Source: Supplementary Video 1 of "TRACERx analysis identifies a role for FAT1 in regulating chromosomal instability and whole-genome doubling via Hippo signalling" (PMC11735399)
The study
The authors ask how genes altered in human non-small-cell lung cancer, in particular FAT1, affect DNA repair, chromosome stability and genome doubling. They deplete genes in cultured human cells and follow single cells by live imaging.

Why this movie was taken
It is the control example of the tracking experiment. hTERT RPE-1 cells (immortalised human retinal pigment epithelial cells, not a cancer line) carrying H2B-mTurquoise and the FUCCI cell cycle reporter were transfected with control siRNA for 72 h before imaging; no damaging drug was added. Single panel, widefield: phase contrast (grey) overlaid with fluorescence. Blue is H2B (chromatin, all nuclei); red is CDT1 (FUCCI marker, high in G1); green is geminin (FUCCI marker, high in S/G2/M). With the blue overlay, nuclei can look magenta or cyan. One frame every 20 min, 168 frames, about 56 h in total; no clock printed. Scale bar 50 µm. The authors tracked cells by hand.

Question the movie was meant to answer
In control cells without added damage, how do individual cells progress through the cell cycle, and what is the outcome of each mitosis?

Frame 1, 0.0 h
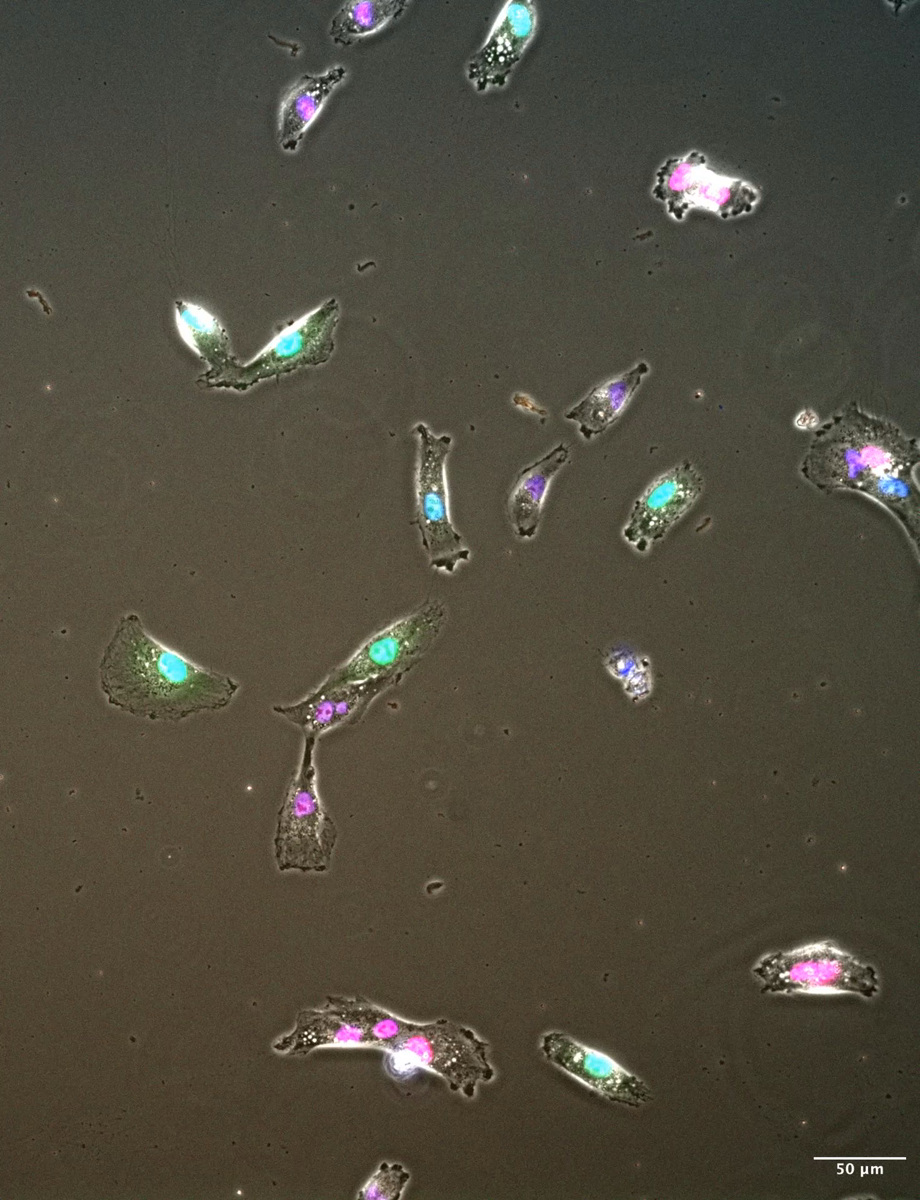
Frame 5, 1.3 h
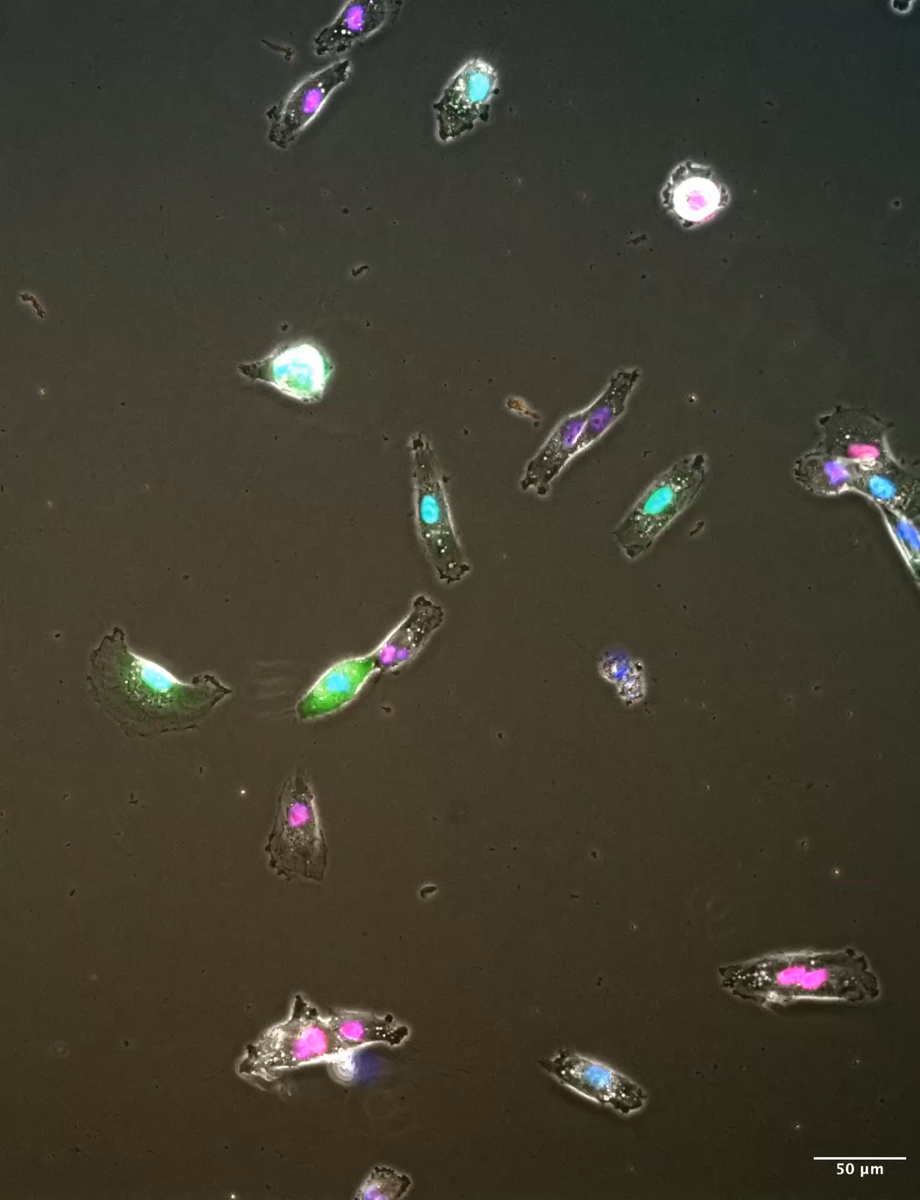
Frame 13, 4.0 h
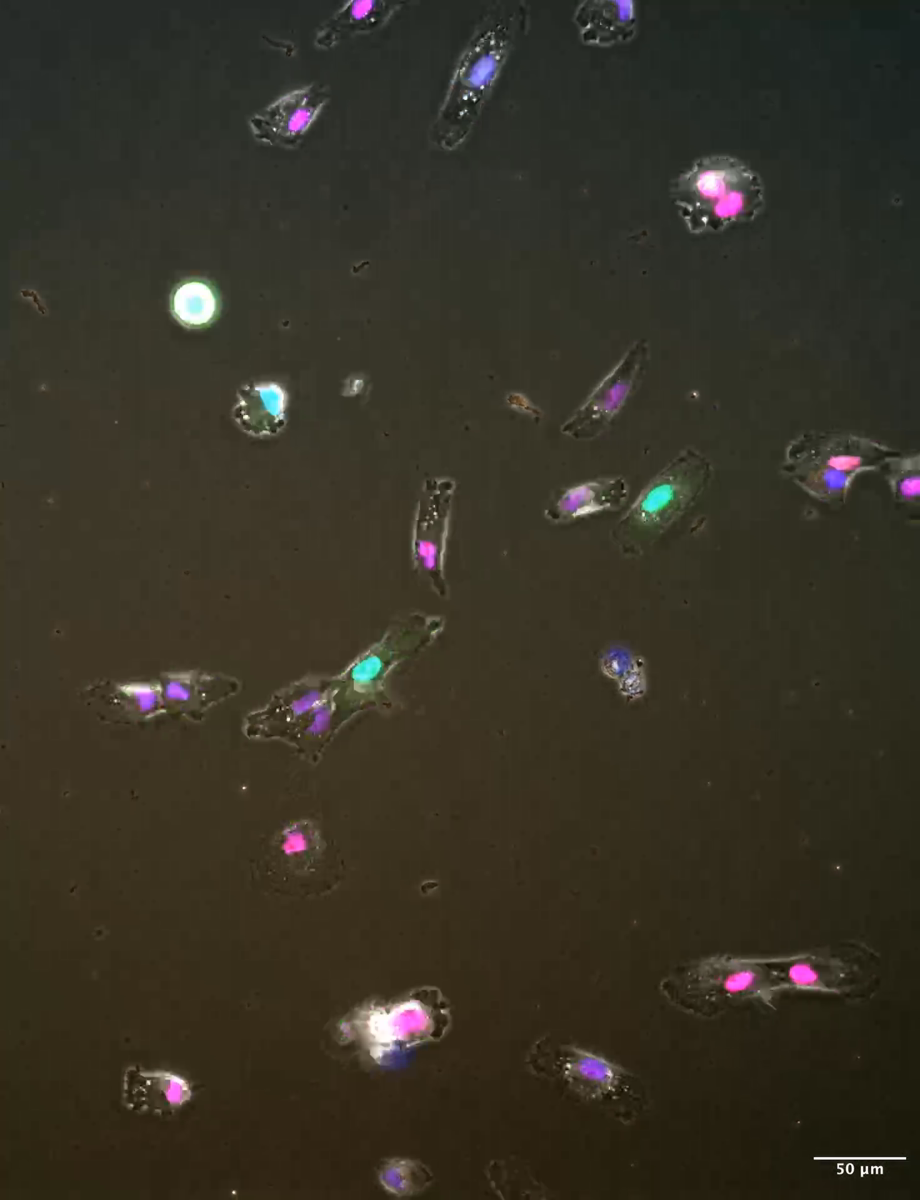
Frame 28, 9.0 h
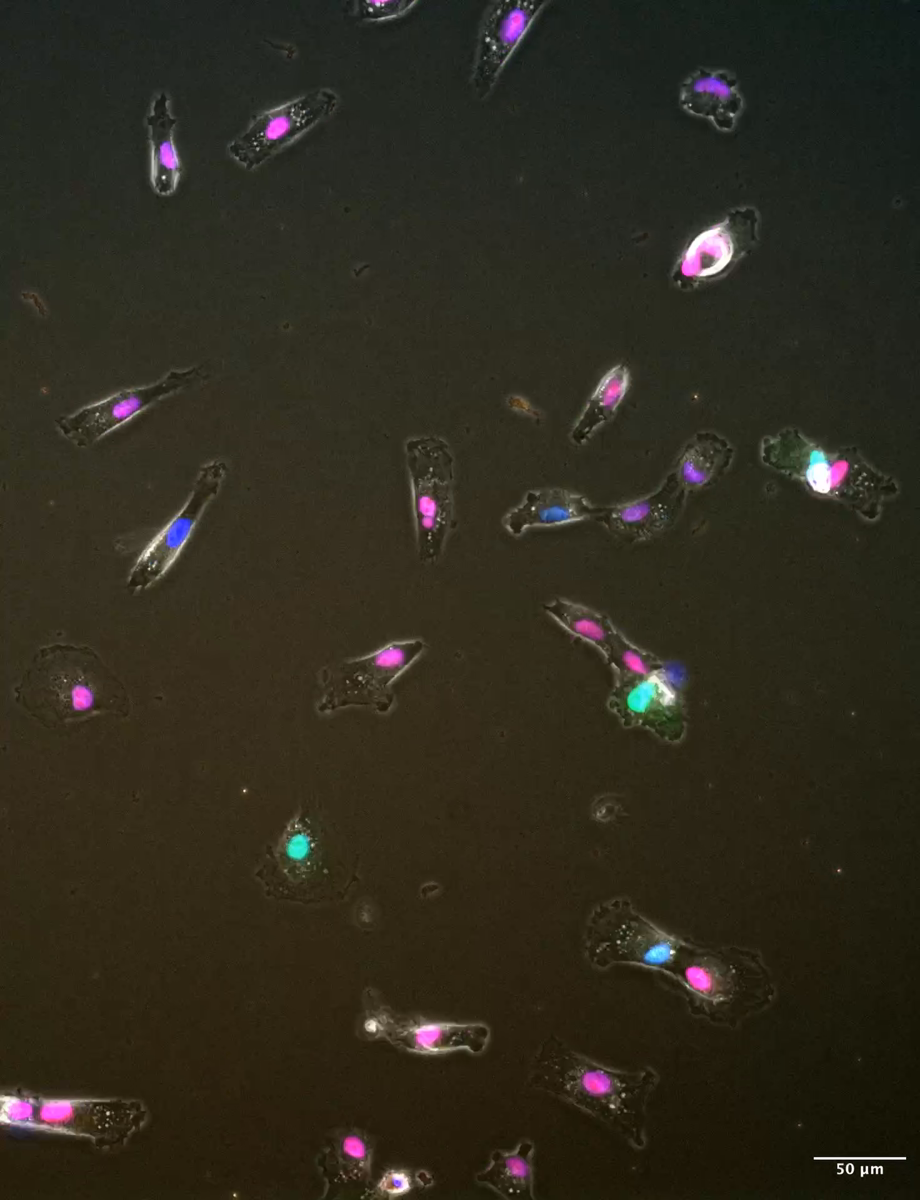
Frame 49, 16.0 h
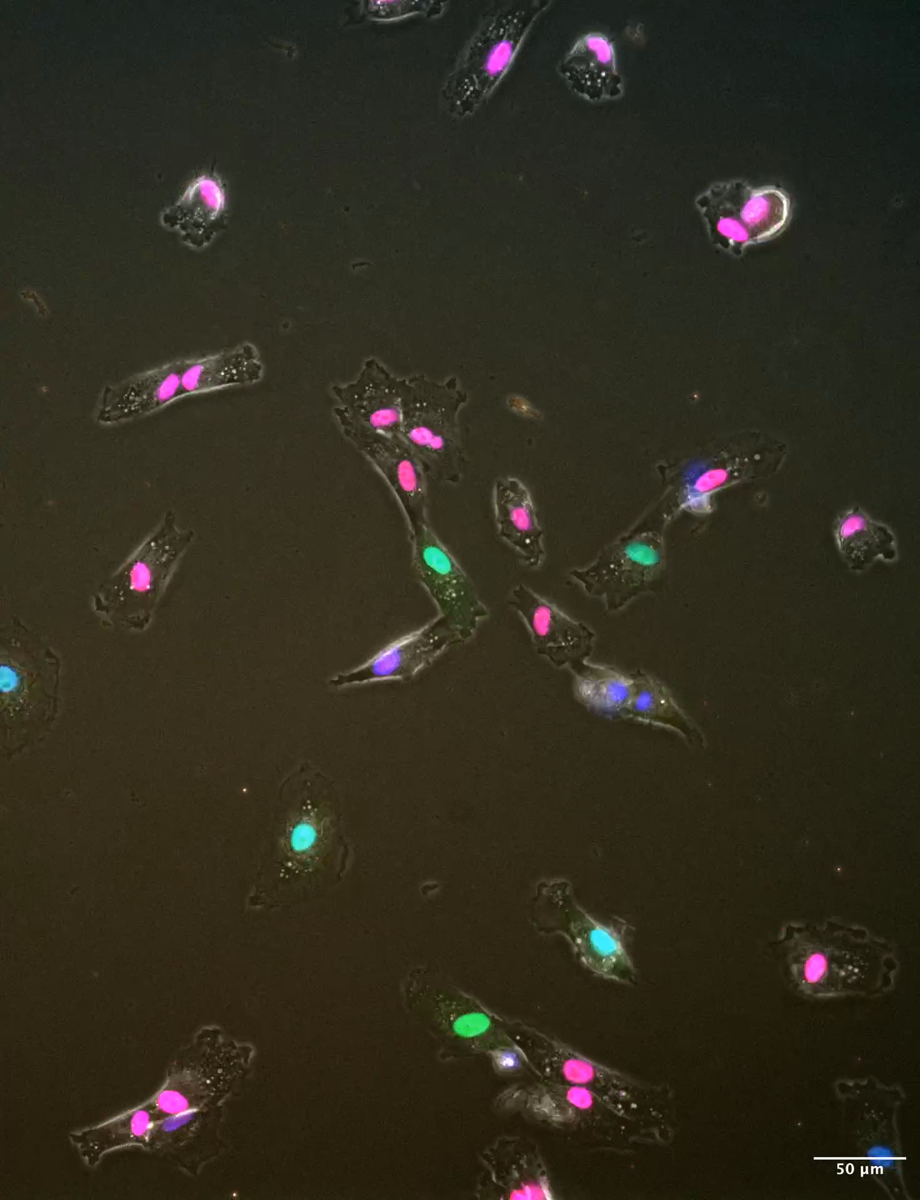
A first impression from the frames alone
Partner loses geminin undivided at nearly the same time as its probable sister divides. Seen: the two cells separate, one rounds and has two daughters by 4.7 h, while the other contracts and loses geminin between 4.3 and 5.0 h with one nucleus left. Known: G2 withdrawal usually empties geminin over hours, whereas mitotic APC/C does it in well under an hour. Inference: the roughly 40-minute loss fits mitotic slippage or failed division better than the slow skips elsewhere, so two routes to undivided G1-like cells may coexist here. The near-synchrony suggests an inherited cell cycle schedule with opposite outcomes.

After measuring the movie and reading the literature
Undivided cell left G2 without visible mitosis
Beside a cell that divided normally, its neighbour lost its S/G2/M marker without dividing, but it did so slowly and with no visible sign of mitosis, which fits the "mitotic bypass" the authors already count in control cells.

Three decisive tests cannot be run: H2B is clipped, so condensation cannot be judged by brightness; DNA content is unknown; and neither cell's birth is filmed, so sisterhood is unknown.

The first reader saw a real event but favoured a route that the frames do not support. Two geminin-positive cells touch and pull apart by frame 11. The upper one has divided by frame 15. The lower one keeps a single nucleus and loses geminin over the same hours.

The proposed test was to look for condensation and for geminin spilling into the cytoplasm. In the dividing cell the spill is plain: cytoplasmic green reaches a mean of 26 (95th percentile 115) at frame 12, and after rounding geminin is gone in one frame. In the undivided cell it never rises, and geminin fades in place. The nuclear outline does shrink at frames 11, 15 and 16, where the cell contracts and the phase halo covers it. Contraction alone is weak evidence, since this cell rounds again at frame 44, long after geminin loss, and flattens with one nucleus.

The loss takes about 96 minutes, not 40. The whole-cell curve nearly matches that of another undivided cell: 81, 68, 58, 26, 14, 12 against 78, 65, 54, 34, 19, 9. There is no kinetic ground for two routes. Kinetics alone are not decisive either: one mitosis, distorted by rounding and saturation, also falls over several frames.

The best explanation is exit from G2 without mitosis (about 85%, this one cell). Its cause and any role of p53, p21 or Cdh1 are untested here.

The source paper used this experiment to count such events. Fig. 6c shows roughly 8-9% in untreated controls and Supplementary Fig. 8 shows an example. Extended Data Fig. 8 gives step times implying a mitosis should span about two of these frames. Fig. 8f does not address bypass. The nearest paper, Zeng et al., defines bypass by these signs and reports slower geminin loss than in mitosis; RPE-1 G2 collapse after damage is also published.

One count sits badly with the paper: in frames 1-18, 3 of 6 geminin exits are undivided. Six events in one window cannot give a rate, and I did not count the whole movie.

What remains is near-synchrony in one pair. Since 6 of 8 followed cells lost geminin within the same six hours, that coincidence is unremarkable. I score the finding low.

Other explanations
1. Mitotic slippage: about 5%. FOR: contraction, smaller nuclear outline at frames 11, 15 and 16, steepest loss at frames 14-15. AGAINST: no full rounding, no compact chromatin and no cytoplasmic geminin seen in frames 9-16; slippage is usually a long arrest (established knowledge), and 20-min frames could hide only a very short one.

2. Failed cytokinesis: about 2%. FOR: one cell remains. AGAINST: one smooth oval nucleus in frames 18-35, unlike the lobed nucleus in Video 2.

3. Halo, focus or display artefact mimicking the fade: about 3%. FOR: halo over the nucleus in frames 15-17. AGAINST: green stays gone through frame 35 while blue remains.

4. Unseen second daughter: about 1%. None found near the cell in frames 9-24.

5. Withdrawal from S rather than G2: about 4%. DNA content is unknown; CDT1 stays low for about 7 h.

Separate claim, shared sister schedule: untestable, 1 pair. In the same 6 h, 6 of 8 followed cells lost geminin, so two neighbours doing so within about an hour is unremarkable.

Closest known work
Nearest: PMC7619399 (Zeng et al.; passages opened): FUCCI plus H2B-mTurquoise, geminin lost without condensation or nuclear leakage, half-time 254 min in bypass against 64 min in mitosis. Differs: those kinetics are from U2OS with induced cyclin E.

PMC11735399 (source; opened): same cells and same event class, counted in controls; no kinetics or sister pairing found.

PMC12316910 (opened): hTERT-RPE1 FUCCI, G2 collapses to a tetraploid G1-like state without envelope breakdown; geminin loss over 4 h against under 30 min. Differs: induced by damage or Nutlin-3A.

PMC5418196 (opened): RPE cells leave G2 via p21 and APC/C-Cdh1 after etoposide.

PMC12871375 (abstract opening only): G2 exit and slippage named as two routes in drug-treated breast cancer cells.

Left as new: only the near-coincidence in one pair of unknown kinship, not an established finding.

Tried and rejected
The 12-min "mitotic" loss of the MID cell was a tracker swap to a neighbouring G1 nucleus; a check shows that cell stays geminin-positive to frame 18. The 53-min figure for the left mitosis is distorted by rounding and white phase saturation. On the whole-cell measure it still falls over several frames (129, 77, 76, 30, 5 k, frames 9-13), so one-step loss is clean by measurement only in the partner and by eye in the mid-left cell; nuclear fall times alone do not separate the two classes. Target track points at frames 36-37 jump to or merge with a CDT1-positive neighbour and were ignored. Condensation could not be measured because blue is clipped. The target was not followed past about frame 49, so re-entry into S phase is unknown. No whole-movie bypass rate was counted. The top cell's cytoplasm was judged by eye only. Video 5 was not opened.

